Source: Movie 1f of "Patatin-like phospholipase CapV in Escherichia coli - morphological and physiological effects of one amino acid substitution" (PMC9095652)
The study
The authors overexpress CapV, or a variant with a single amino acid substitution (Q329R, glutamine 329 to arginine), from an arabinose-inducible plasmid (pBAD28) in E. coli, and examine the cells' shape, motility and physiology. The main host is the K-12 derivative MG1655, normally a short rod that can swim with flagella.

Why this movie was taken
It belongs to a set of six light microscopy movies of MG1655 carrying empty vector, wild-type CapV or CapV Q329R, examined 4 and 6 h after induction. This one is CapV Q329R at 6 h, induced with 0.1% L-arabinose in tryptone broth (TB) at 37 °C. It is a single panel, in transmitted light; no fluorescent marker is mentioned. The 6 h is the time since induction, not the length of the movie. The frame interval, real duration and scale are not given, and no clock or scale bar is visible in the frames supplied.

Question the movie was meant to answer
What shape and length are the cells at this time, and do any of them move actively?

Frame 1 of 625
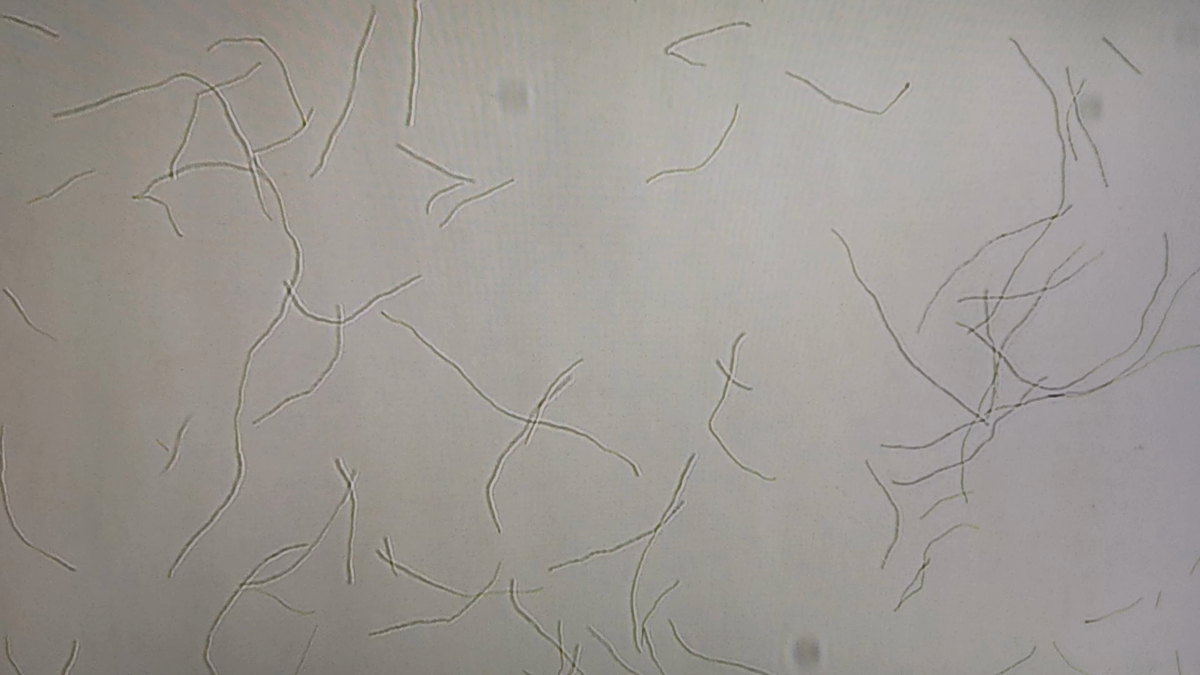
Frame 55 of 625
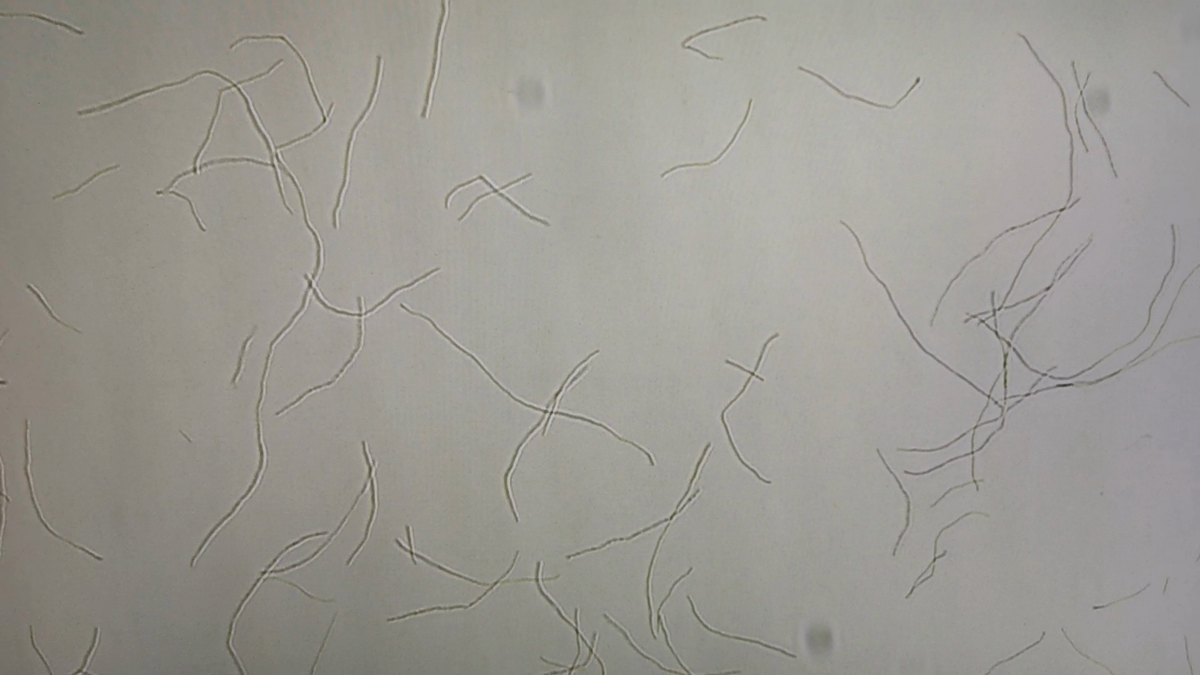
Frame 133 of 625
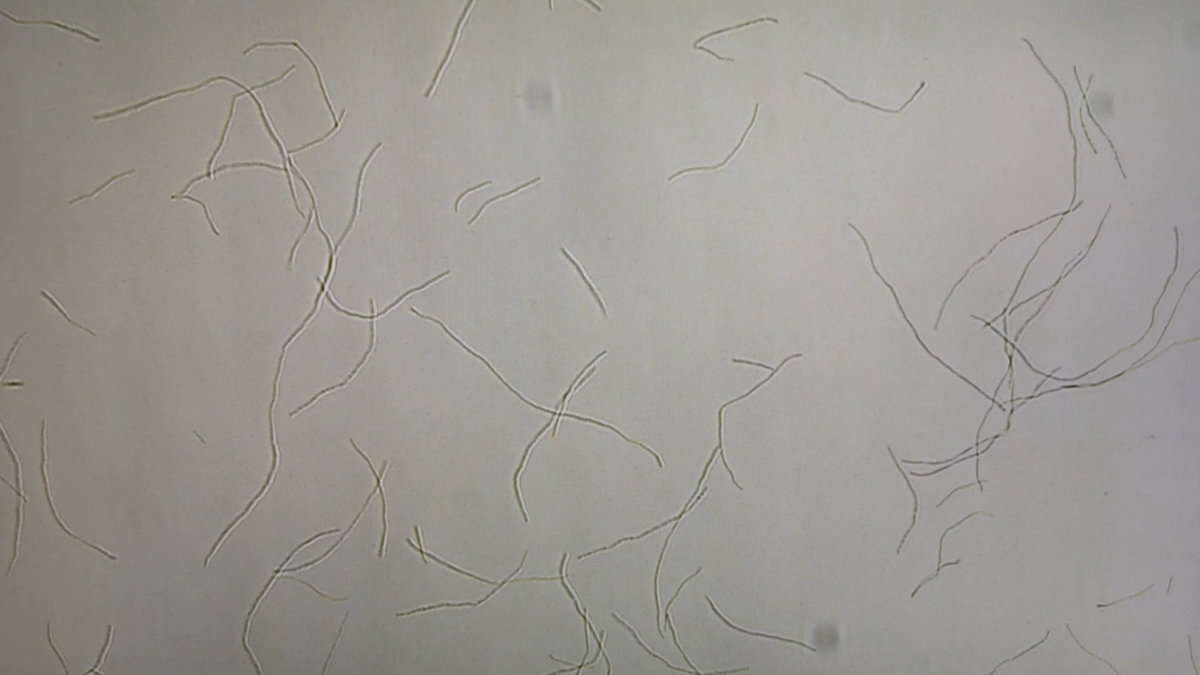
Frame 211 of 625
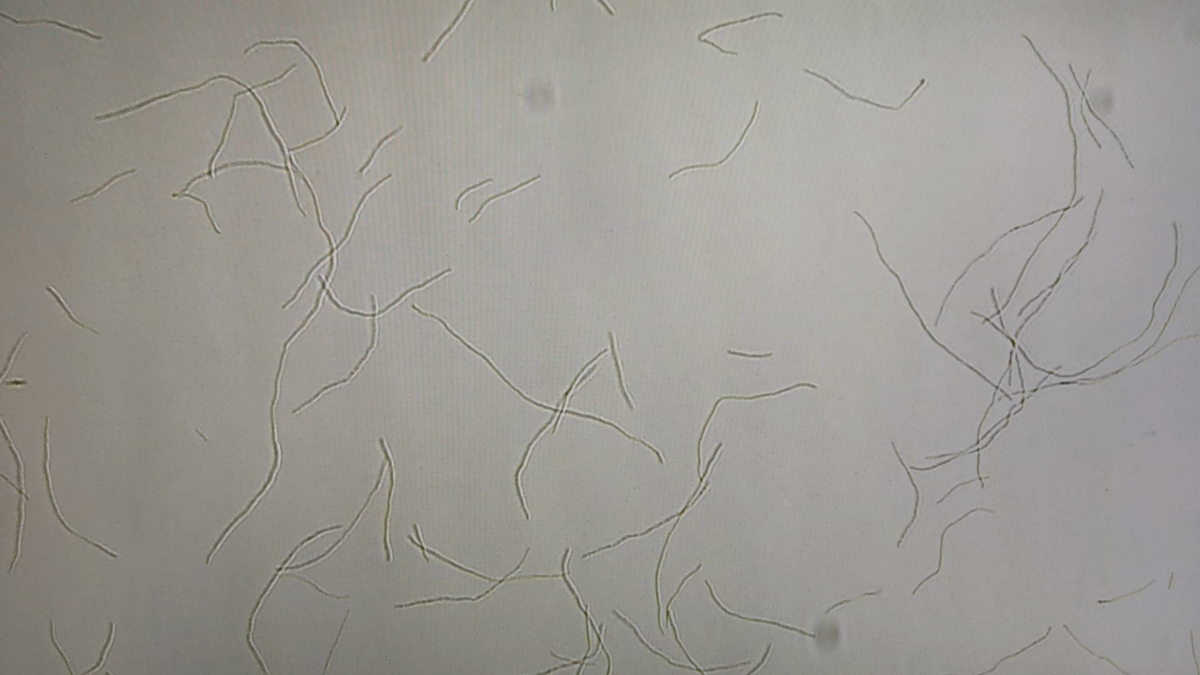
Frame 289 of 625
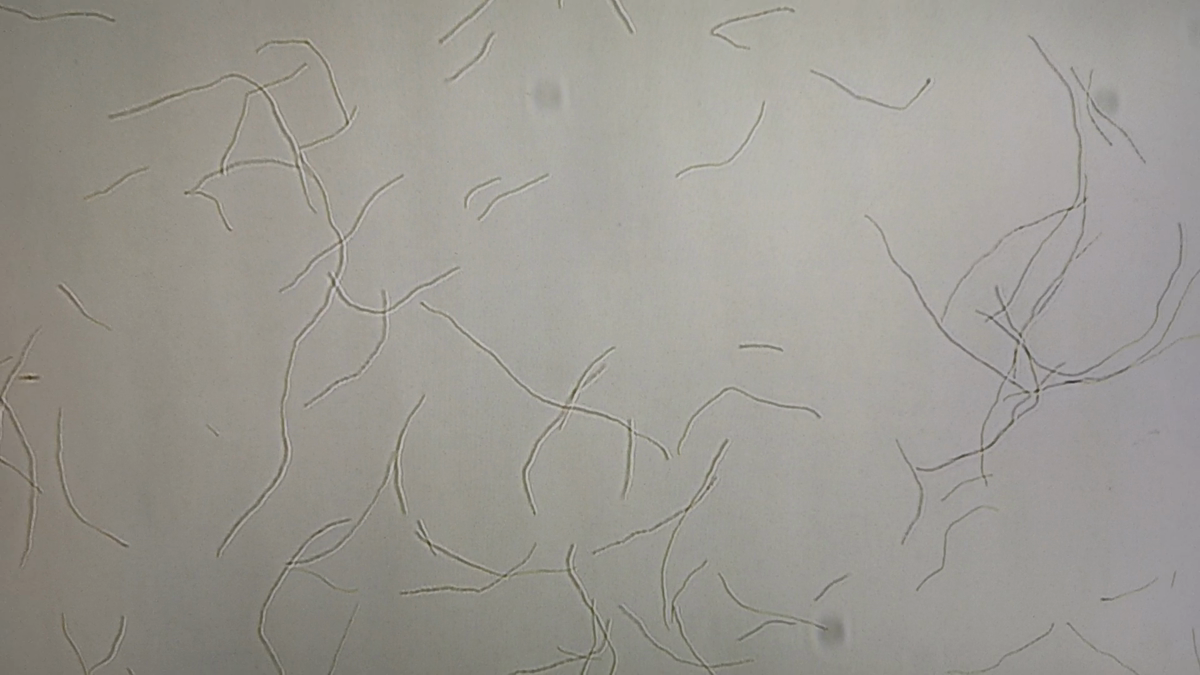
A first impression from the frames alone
A kinked filament works as an in-plane rotor and turns most of a full circle in one sense. The filament's kink points left at frame 1, up-left by 211, up near 309, right near 464, down-right at 543 and down at 621. That is roughly 260 to 270 degrees clockwise with no reversal seen, little net travel, and an included angle that stays roughly constant. The kink always stays on the same side of the turn, so the cell is not rolling as the slender swimmers do. L-shaped self-propelled bodies are known to circle because their thrust misses the centre of drag. My inference is that the division-blocked cell has a fixed kink and flagella spread along two arms, so shape may turn propulsion into rotation. This explanation does not need surface circling.

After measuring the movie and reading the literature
A bent, overlong bacterium turns like a propeller
One long, bent E. coli cell (one of 18 bent-cell tracks in this movie) turned steadily through about three quarters of a circle about a point close to its own body, but whether its bend, or a few leftover motors with a loose hold on the glass, turned it is untested.

Six hours after induction of CapV Q329R, division is blocked and the E. coli form filaments. One kinked filament right of centre turns: 264-266 degrees clockwise on screen across the movie, with no reversal in the smoothed record. It is one of 18 bent tracks; the others turn less than 20 degrees. In 131 frames where it lies clear of neighbours, all after frame 225, its bend stays at 109 +/- 1 degrees. A looser refit found no change of side earlier either, though that check is only partly independent. So it neither flexes nor rolls as far as can be seen. Static cells nearby do not rotate, and thermal turning would be about 7-13 degrees under assumed scale and frame rate. The turning is active.

The cause is untested. The decisive tests, flagellar staining, motor mutants and many kinked cells, cannot be run on these files. The first reader proposed that the kink turns thrust into rotation. What can be measured is the centre of rotation. It falls on the cell, about 15-18 pixels from the kink on one arm, and within 7 pixels of the body in each quarter, whichever drift reference is used. A free body of this shape under pure torque would pivot about 26 pixels away; a single thrust would need a lever of about 100 pixels, longer than either arm. This favours a loose hold near the kink, with one or a few remaining motors (about 0.45), over a free L-shaped swimmer (about 0.38). The margin is small. Against my reading, the pivot creeps by about 6 pixels, more than static references scatter (0.8-3.6), so a firm tether is not met. The torque estimate rests on assumed frame rate and scale, and wall drag would raise it.

No repeat was found in five other movies, of which only one has filaments; a kinked cell there turns while rolling. That file's label conflicts with Fig. 2, so it is not a control.

The paper finds flagella nearly gone at 6 h, yet reports rare filaments up to about 20 cell lengths still swimming. This cell, about 14-18 lengths by my estimate, fits. Figs 1, 2, 7 and 9 and the supplement text do not describe the turning. The nearest paper opened, on curved elongated Enterobacter, reports long-axis rolling. What is left as new is one measured in-plane turn and its pivot.

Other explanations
1) FIRST READER: free kinked body turns off-axis thrust into rotation, 0.38. For: rigid bend, no rolling, creeping pivot, tiny force needed (0.04-0.08 pN, same assumptions). Against: equivalent single-thrust lever is about 100 px (94-107), more than either arm, so it needs a near-couple from two arms; pivot on the body would be coincidence; 17 of 18 bent tracks do not turn more than 20 deg, weak because many look attached. Needed tests (turning sense versus kink shape over many moving bent cells; motA) cannot be run: only one such cell. 
2) Circling near a wall with body rolling, 0.1. Against: this cell does not roll. In file 1e 20 of 20 tracks turning more than 60 deg change bend side, 12 clockwise and 8 not; side is noisy for nearly straight cells. 
3) Passive flow or pushes by passing swimmers, 0.06. Against: static cells do not rotate, which says little of flow since they are stuck; a short filament beside it turned only -9 deg net over frames 139-475 while the rotor turned about 150; it may itself be attached. 
4) Brownian turning, <0.01: expected 7-13 deg rms (same assumptions). 
5) Camera rotation: excluded by a check.

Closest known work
Nearest, PMC9241836 (passages read): elongated, curved Enterobacter SM1_HS2B swim by rigid-body rotation about the LONG axis, and some jiggle or rotate with little translation before swimming. Same: long bent motile cells. Different: rolling, other species; passages read contain no in-plane turn or pivot. 
PMC5435708 (passages read): cephalexin-elongated E. coli stay motile, flagella apparently randomly distributed. Different: analyses length, not bend. 
PMC8479359 (passages read): L-shaped artificial swimmers rotate one way because of shape; mostly simulation. 
PMC4438609 (title and abstract opening only): E. coli circling near surfaces, simulated. 
Left as new: one measured example of non-rolling in-plane turning of a kinked E. coli filament, with its pivot. Tethered-cell rotation is established knowledge, not looked up here.

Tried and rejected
First tracker run lost arm A onto a static neighbour before frame 229, discarded; re-seeded from frame 1 with a stiffer shape prior. First drift script ran out of memory. The stiff model's constant angle was not trusted; skeleton and looser refit added. Hard tether tested and not met. Pivot repeated with five drift references and a bootstrap. Component tracker recovers the rotor at 0.46 deg/frame over frames 225-457, but loses overlapping cells and swaps short ones; its tracks are not unique cells. Strips of in-place candidates in 1e gave no clean match. Searches found no bent-filament in-plane rotor; open papers, title and abstract words only.

